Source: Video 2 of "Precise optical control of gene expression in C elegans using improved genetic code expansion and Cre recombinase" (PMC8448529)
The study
The authors put a photocaged lysine (PCK) into Cre recombinase in living worms. 365 nm light removes the cage, and Cre can then switch on a loxP-controlled target gene. Here the target is the light-gated channel ChR2 fused to mKate2. Caged Cre (optPC-Cre) and its target are driven by the glr-1 promoter, active in glutamatergic neurons including command interneurons.

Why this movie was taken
It belongs to a behavioural test of whether the system allows optical control of neurons. Worms were grown on PCK, uncaged with 365 nm light, then kept about 24 h on plates without all-trans-retinal (ATR), the ChR2 cofactor; a companion movie shows worms given ATR. Several worms move freely on an agar plate with a thin bacterial lawn, filmed in greyscale transmitted light on a WormLab tracker in one panel; worms appear dark and no fluorescence is shown. The methods give a 1 s pulse of 470 nm light at 150 mW/cm2; its time in the movie is not stated. No clock or scale bar is visible in the frames supplied.

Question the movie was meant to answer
How do these worms move before, during and after the blue light, and does their movement change?

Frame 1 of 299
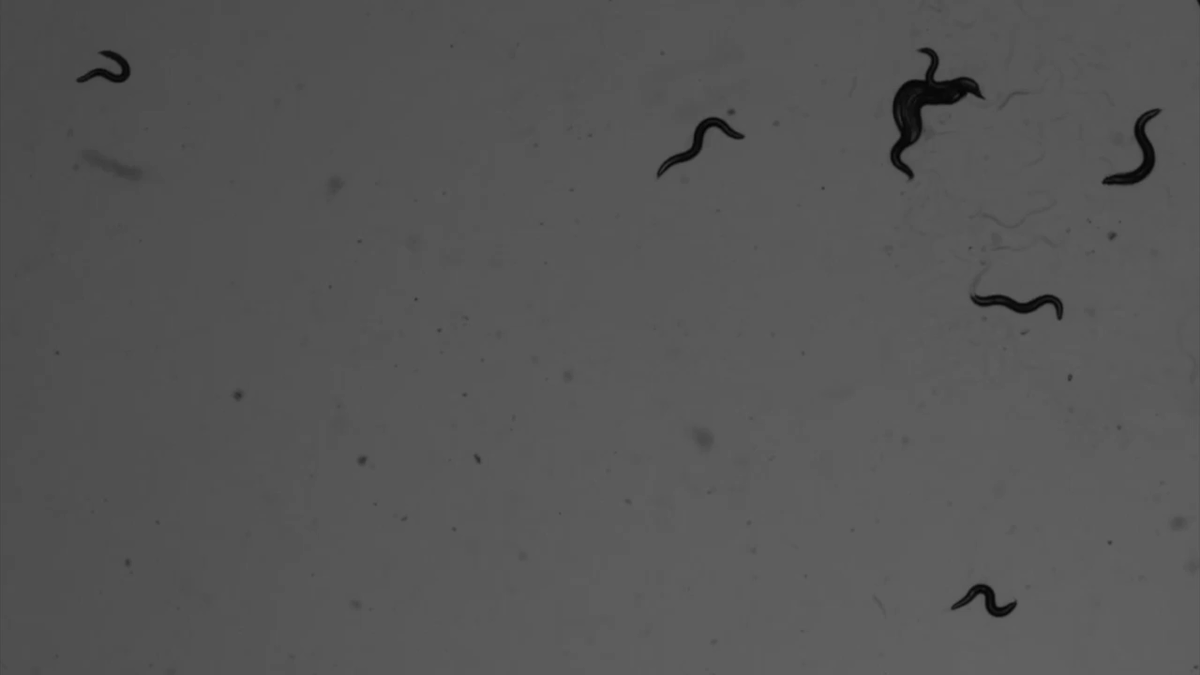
These worms crawl by passing dorsoventral bends along the body: cholinergic motor neurons contract muscle on one side while GABAergic neurons relax the other. Command interneurons set direction. From other work, AVA, AVD and AVE drive reversals, while AVB and PVC promote forward runs. The glr-1 promoter is active in both groups and in other neurons, so depolarising all its cells at once would probably upset this balance, with reversal the likeliest outcome.

Here, uncaged Cre should have switched on ChR2::mKate2 in those neurons, although transmitted light cannot show whether it did. Without ATR, the channel lacks its chromophore and should pass little or no current under 470 nm light. The movie therefore asks what blue light does by itself, including through the worms' native LITE-1-dependent light avoidance, which could also cause reversals.

The motor system looks intact: five separate worms hold smooth, alternating bends, the one nearest the left edge being more sharply curved, and none is rigid or tightly coiled. Several others lie in contact in a clump, where touch could alter their movement independently of light. Faint sinuous tracks in the lawn record earlier crawling. One frame cannot give speed or direction, and nothing in it marks a light pulse, so I take it as the provisional baseline.

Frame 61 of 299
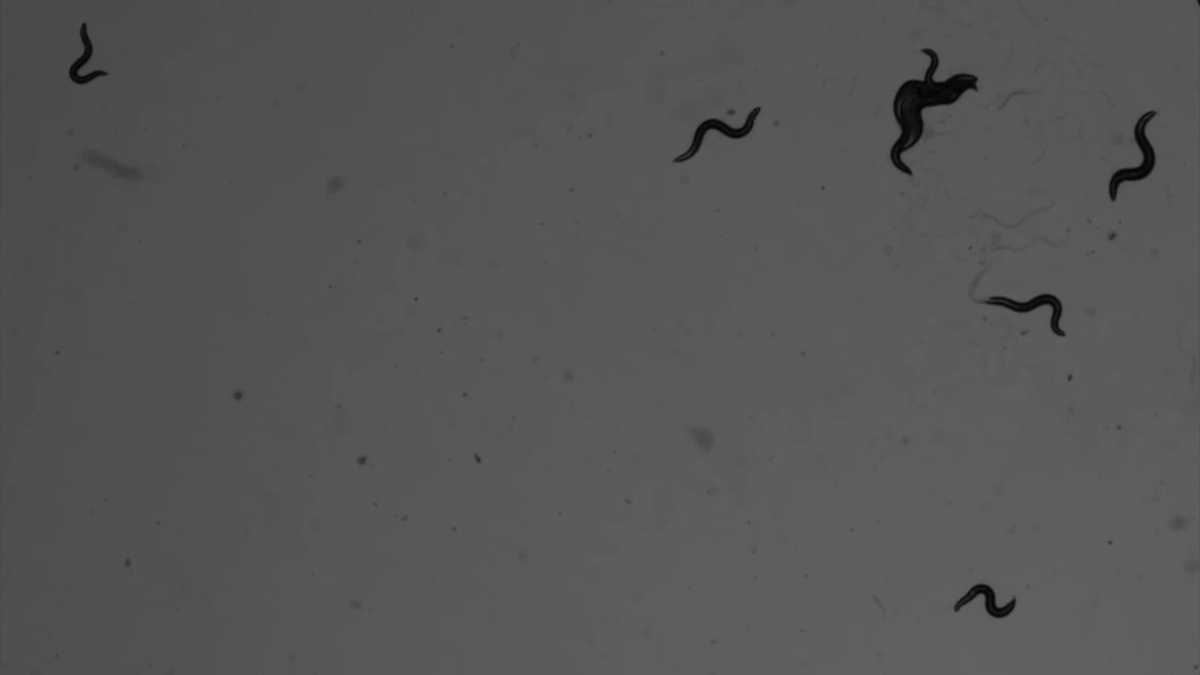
The motor circuit is producing sustained, one-directional crawling. Four of the five separate worms keep the same leading end throughout: it swings into a new bend and the rest of the body follows. The worm nearest the clump bends its leading end upward as its rear draws in along the same path, and the worm below the clump leaves a fresh track behind its trailing end. This is probably forward crawling, with AVB and PVC favoured over AVA, although heads are hard to identify here.

Activity differs between animals. The worm near the left edge goes furthest, following its leading end around a deep turn, so its earlier sharp curve was part of locomotion. The worm nearest the right edge advances only slightly, and the lowest one barely moves. The clump makes only small shifts. Slow worms may be dwelling on food, where dopamine and serotonin signalling is known to reduce speed.

No shared stop or reversal marks a blue-light response, so this still serves as a provisional baseline.

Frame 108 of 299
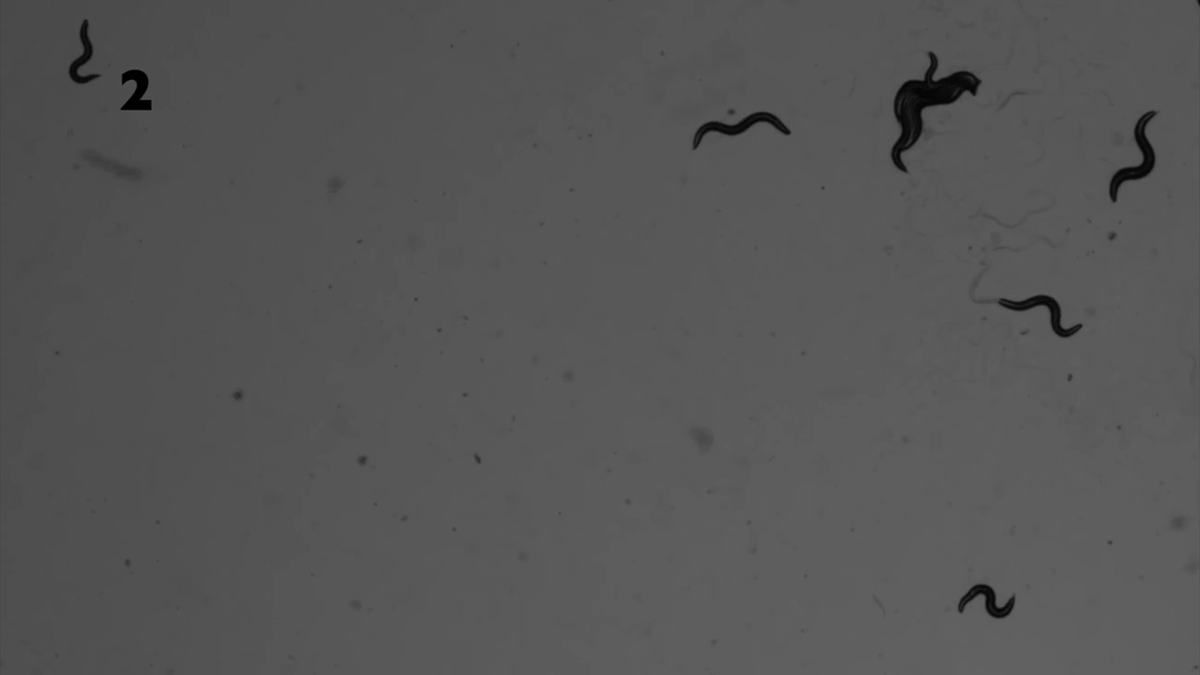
The forward-crawling programme continues in two worms, while a third now switches direction before any light, since an added countdown only reaches "3" and then "2". The worm nearest the clump moves steadily toward it by about a quarter of a body length, and its leading end swings from one bend into the opposite one. The worm below the clump does the same more slowly, lengthening the track behind it. Such alternation fits head motor neurons starting each bend while body-wall motor neurons, with stretch feedback known from other work, pass it backward.

The worm near the left edge first finishes its forward run, drawing in its finely tapered tail. From about frame 95 its hooked head straightens and its tail starts to slide out again over the same path. This is probably the start of a spontaneous reversal, with AVA and A-type motor neurons taking over from AVB and B-type drive. In other work, undisturbed worms make brief reversals about 2-4 times a minute (PMC3080377).

The worm nearest the right edge is almost still, the lowest one slips back by a few hundredths of its length, and the clump shifts little. Because one worm can reverse unprompted, a light response would be clearest as several worms changing together.

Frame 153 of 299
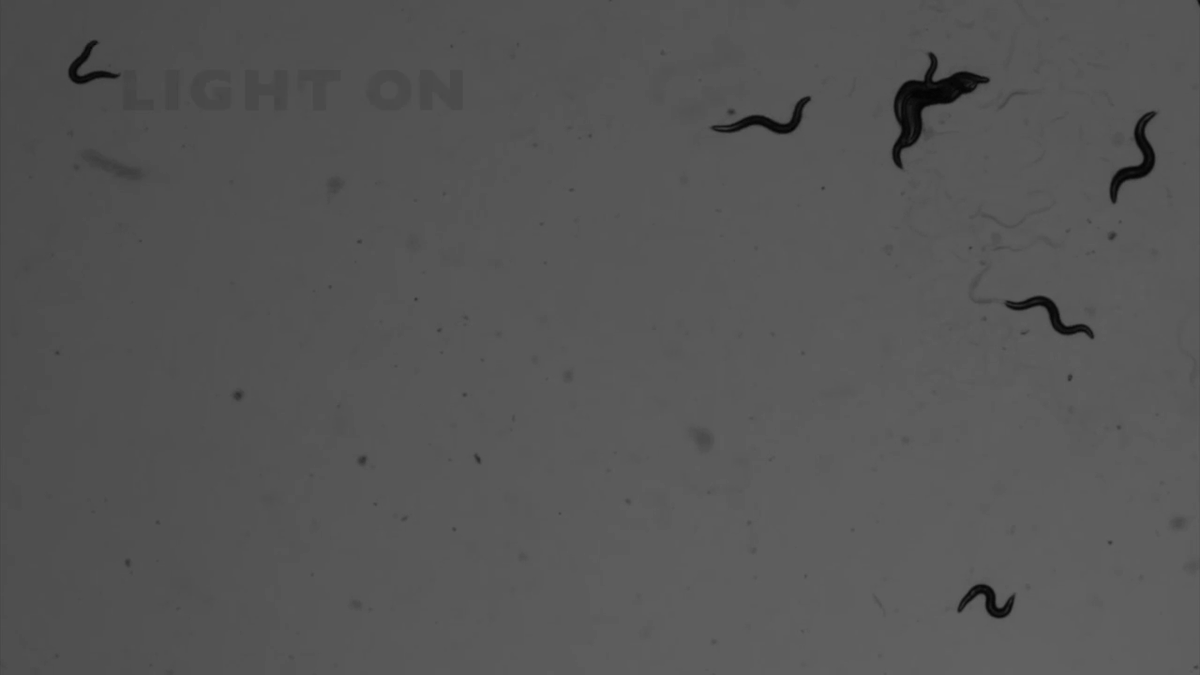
Two worms keep the forward motor programme up to the edge of the stimulus, while the left-edge worm backs up and then stops: the countdown passes "1" and "LIGHT ON" is just fading in, so this interval completes the baseline. The worm nearest the clump advances about a third of a body length and swings its leading end from a downward to an upward bend, while the worm below the clump pushes its leading end onward and draws its tail along. AVB-driven drive to the B-type motor neurons probably sustains both.

In the left-edge worm, the tail slides out along the path it had just travelled and the head is drawn back toward the turn, about a fifth of a body length in all. The movement ends by about frame 147, before the caption appears, and the head then begins a new bend. AVA and A-type drive probably powered this spontaneous reversal and then gave way.

The right-edge and lowest worms hold their postures, and one end of an animal in the clump stretches outward. The light has barely begun, if at all, so this cannot yet show whether ChR2 without ATR is silent or whether LITE-1 will act. It does show that a reversal in one worm need not mean light.

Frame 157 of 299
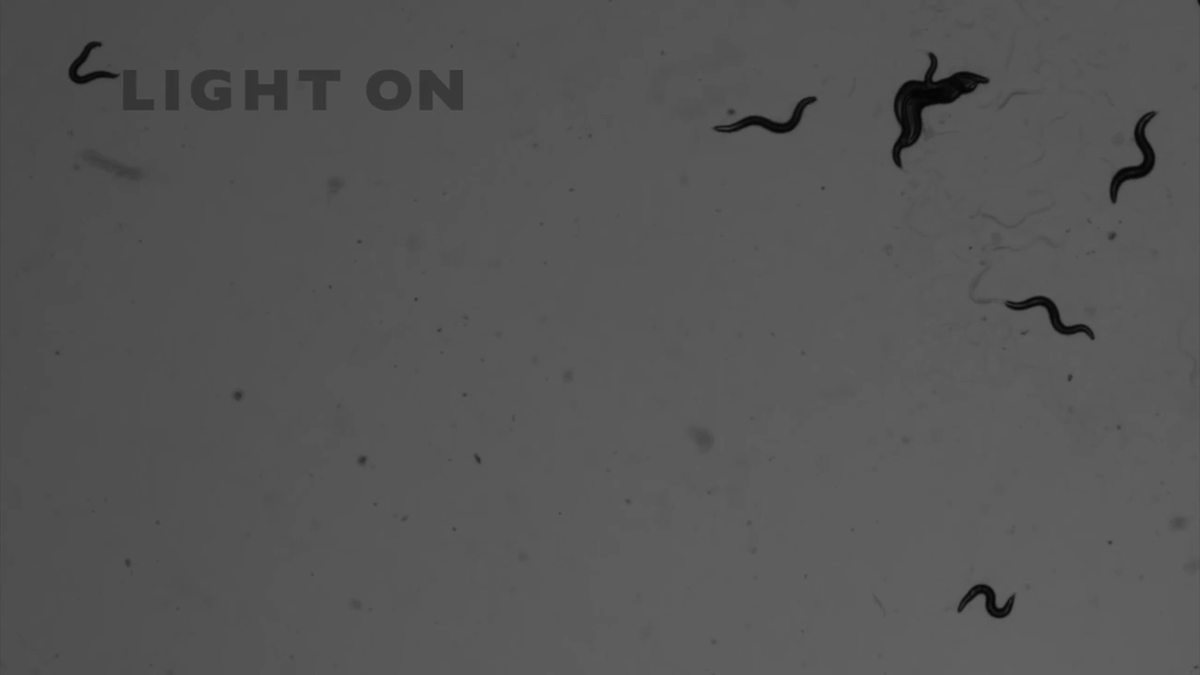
The forward motor programme carries on without a break in the worm nearest the clump as "LIGHT ON" becomes clearer. It still slides toward the clump, its leading end reaching a little further and its tail following by a similar small amount, so its wave keeps travelling in the same direction. The left-edge worm, which has stopped backing up, bends its head further while its body stays almost in place. The worm below the clump changes almost too little to judge, and the other worms hold their postures. No animal starts a reversal, stiffens or contracts.

From other work, ChR2 carrying retinal opens within milliseconds of blue light. In the companion movie with ATR, worms begin to stop or shift along their paths at about this stage of the same caption, including worms that had been still. Continued crawling here is therefore what ChR2 without its chromophore would predict. Four frames are few, though, and the background does not brighten, so the timing of the pulse rests on the captions. A LITE-1 response could still follow.

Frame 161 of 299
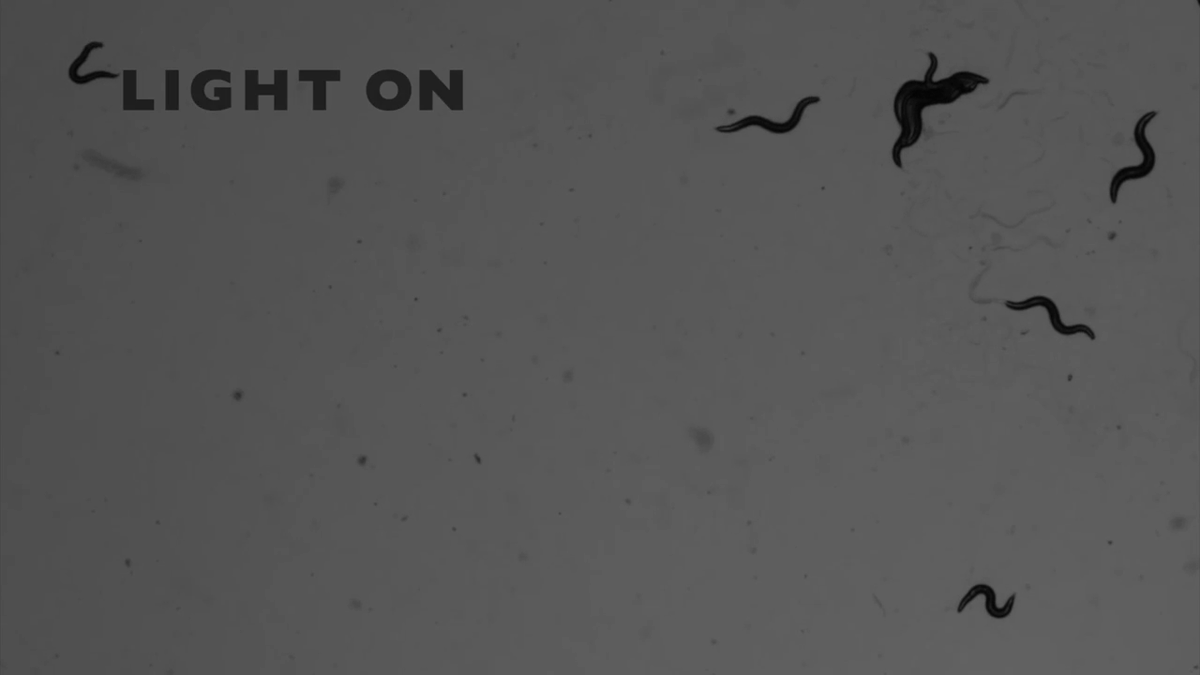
The worms' motor state does not visibly change as "LIGHT ON" reaches a much stronger contrast. Only the worm nearest the clump clearly moves: both its ends creep toward the clump by the same slight amount, so its body wave still drives it forward along its path. The left-edge worm keeps its head bent with its body almost in place, the other worms and the clump hold their postures, and none begins to reverse, shorten or stiffen.

This adds to the case that the glr-1 neurons are not being strongly depolarised, as expected if ChR2 lacks retinal. The slow worms count here too: in the companion ATR movie, worms that were almost motionless start to slide along their bodies by this point in the caption, whereas the right-edge and lowest worms do not. The evidence stays limited because the background does not brighten and the caption's fade need not match the pulse onset. If the light is on, this interval is probably also too short to exclude a LITE-1 response, so later directions matter more.

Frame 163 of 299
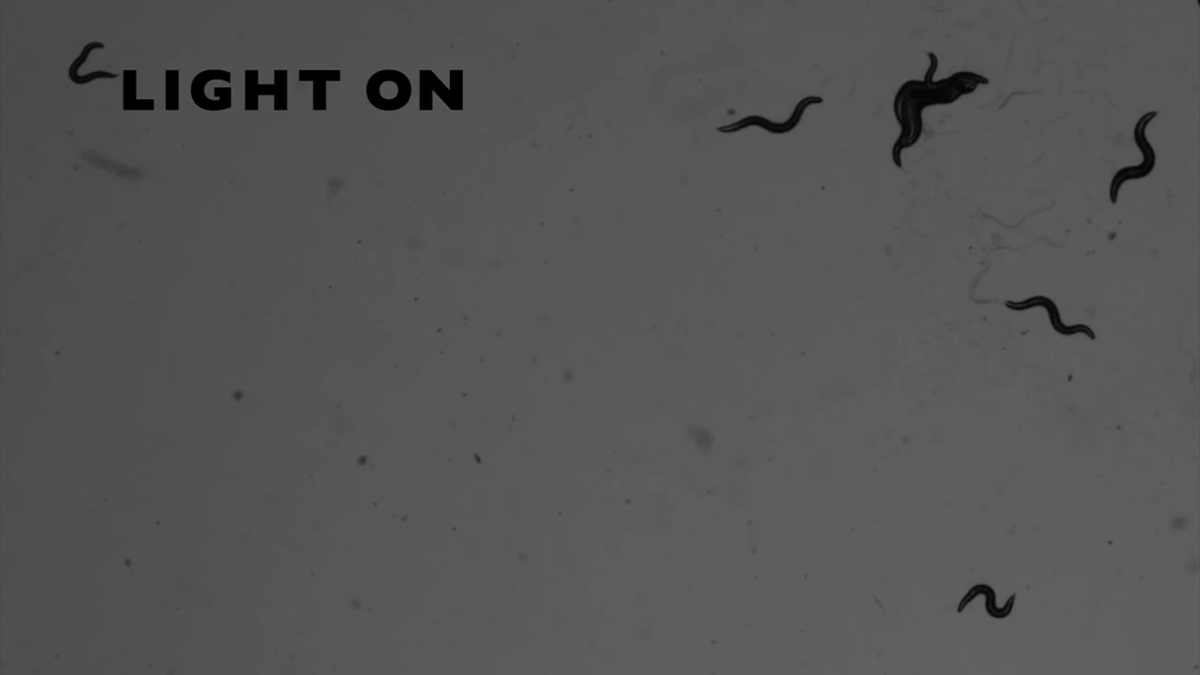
The worms' motor state does not visibly change as the "LIGHT ON" caption reaches full strength. The worm nearest the clump creeps on by a sliver, both ends shifting toward the clump, so its forward wave has not been stopped or turned around. The other separate worms and the clump keep their postures, with no shared flinch, shortening or reversal.

Two frames add little alone, but the stage matters. In the companion ATR movie, crawling worms have stopped or turned back and still worms have started to slide by the time the caption is this strong, so a circuit driven through ChR2 can show itself this early. Its absence here fits a channel without retinal. The plate background stays equally dark, perhaps because the tracker's camera filters out blue light, so the pulse itself cannot be confirmed. The full-strength caption is best taken as the authors' marker for the stimulus period. A slower LITE-1 response is not yet excluded.

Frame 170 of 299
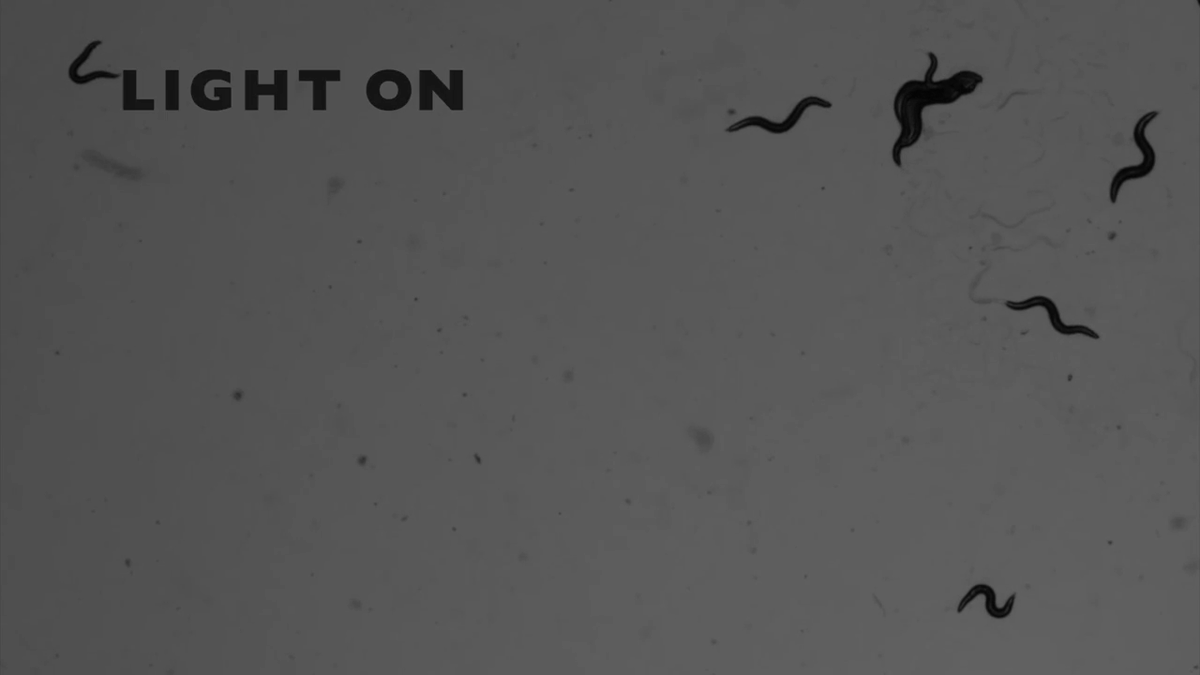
The forward motor programme persists in the worm nearest the clump through the full-strength caption, which now starts to fade. This worm carries both ends toward the clump by about a fifteenth of a body length, at least matching its baseline pace, so neither arrest nor reversal has interrupted its wave. The worm below the clump extends its leading end slightly in the same direction.

The left-edge worm begins to straighten its bent head, but its body has not yet clearly moved. The right-edge worm slips back by a little under 2% of its length, its tail end reaching out slightly, and the lowest worm holds its posture. In the clump, one protruding end draws back slightly. That could be a head bend, a small withdrawal or a push from a neighbour. These changes are tiny and unlike one another, so they are not a clear shared response, although a weak LITE-1 effect could begin this way.

Continued forward crawling strengthens the case that ChR2 without retinal is not driving the glr-1 neurons strongly enough to favour AVA-led reversal. It cannot confirm ChR2 expression.

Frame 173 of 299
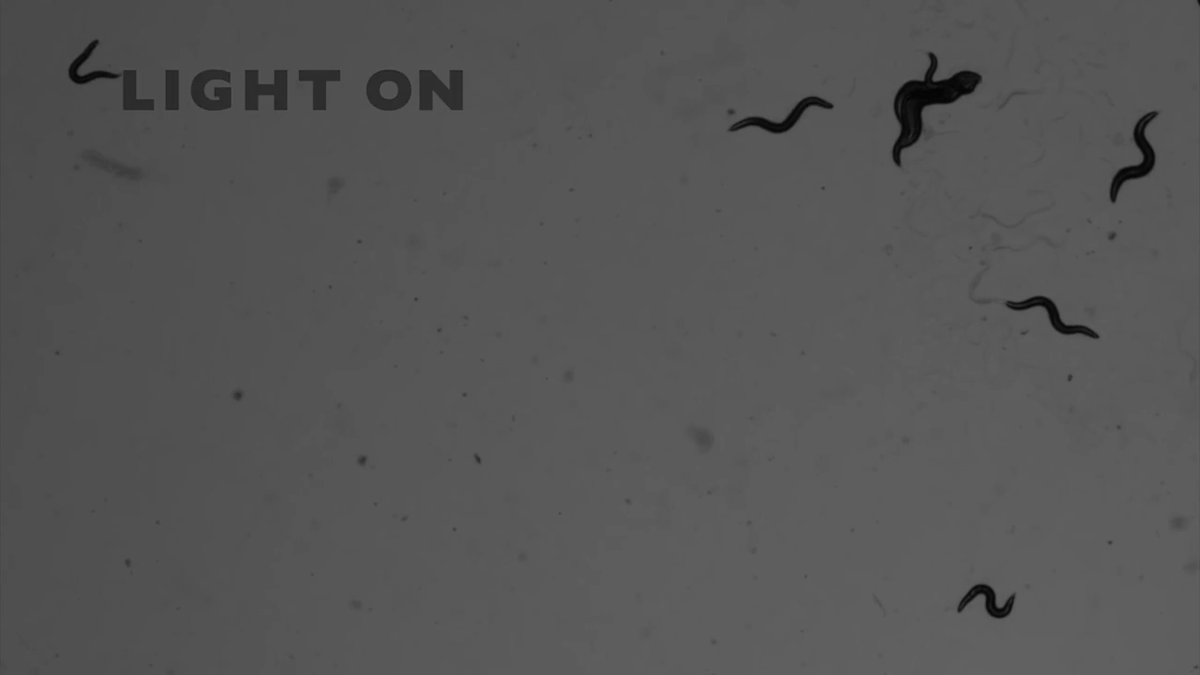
The motor circuits begin to differ as the "LIGHT ON" caption fades further. The worm nearest the clump still creeps toward it, both ends shifting by the same sliver, so its body wave keeps its forward direction. The left-edge worm goes on straightening its head while its body and tail start to slide back slightly along their path, so its earlier reversal probably resumes here. In the clump, the protruding end draws in almost completely. The other separate worms hold their postures, and none shortens or stiffens.

The fade-in, full strength and fade-out last nearly 30 frames, and the countdown digits also came 30 frames apart. If each digit counted one second, the caption would match the 1 s pulse. In the companion ATR movie, worms stop, turn back or start to slide within about the first ten frames of this caption, so the lack of any such early change here fits a channel without retinal. The left-edge worm's later start could be a slow LITE-1 effect, or another spontaneous reversal like the one before the light.

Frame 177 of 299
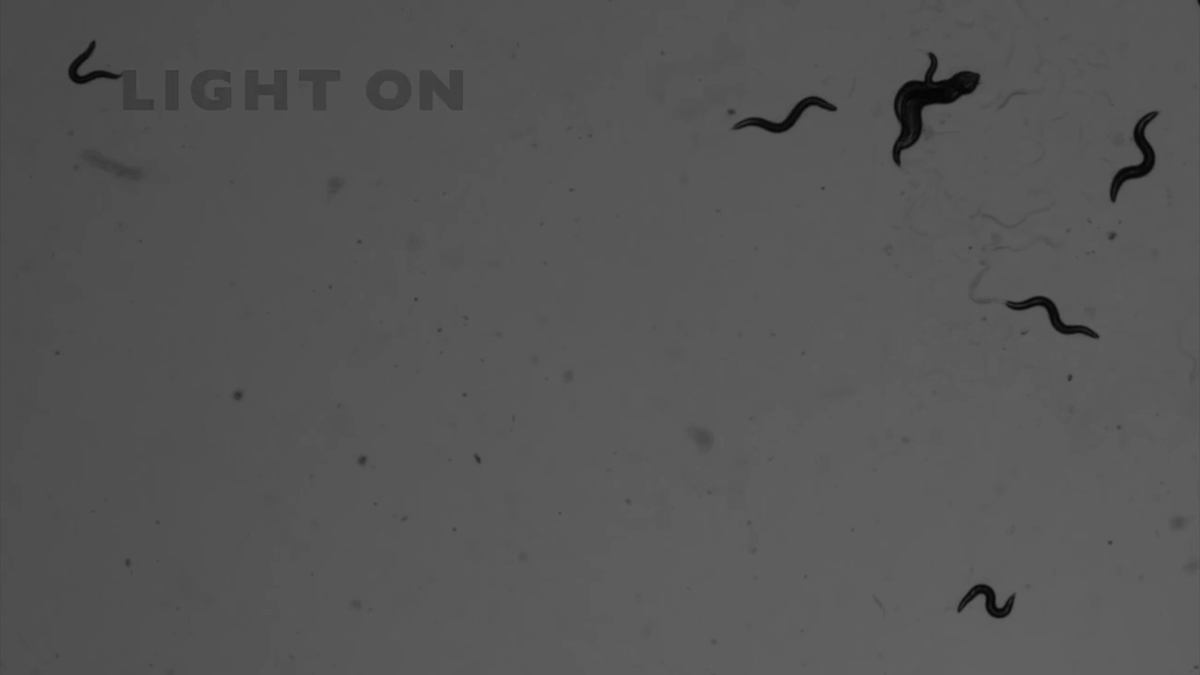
The crawler nearest the clump keeps running its forward motor programme as the "LIGHT ON" caption almost disappears, while the left-edge worm backs up. Both ends of the near worm creep toward the clump by the same sliver, at about the pace seen during the caption and before it, so its body wave neither stalls nor turns around. The left-edge worm's body slides back by a few hundredths of its length, with its tail edging outward, as its AVA-led reversal probably builds. The other separate worms hold their postures, with any shift too small to judge.

This interval is probably close to the end of the pulse, and no twitch, pause or change of direction is shared by the worms. From other work, ChR2 currents decay within tens of milliseconds once light stops, so a driven circuit could also show a change as that drive is released. The lack of a shared one fits glr-1 neurons that were never strongly depolarised, as expected without retinal. However, four frames are short for a behavioural change, and the left-edge worm leaves a delayed LITE-1 response possible.

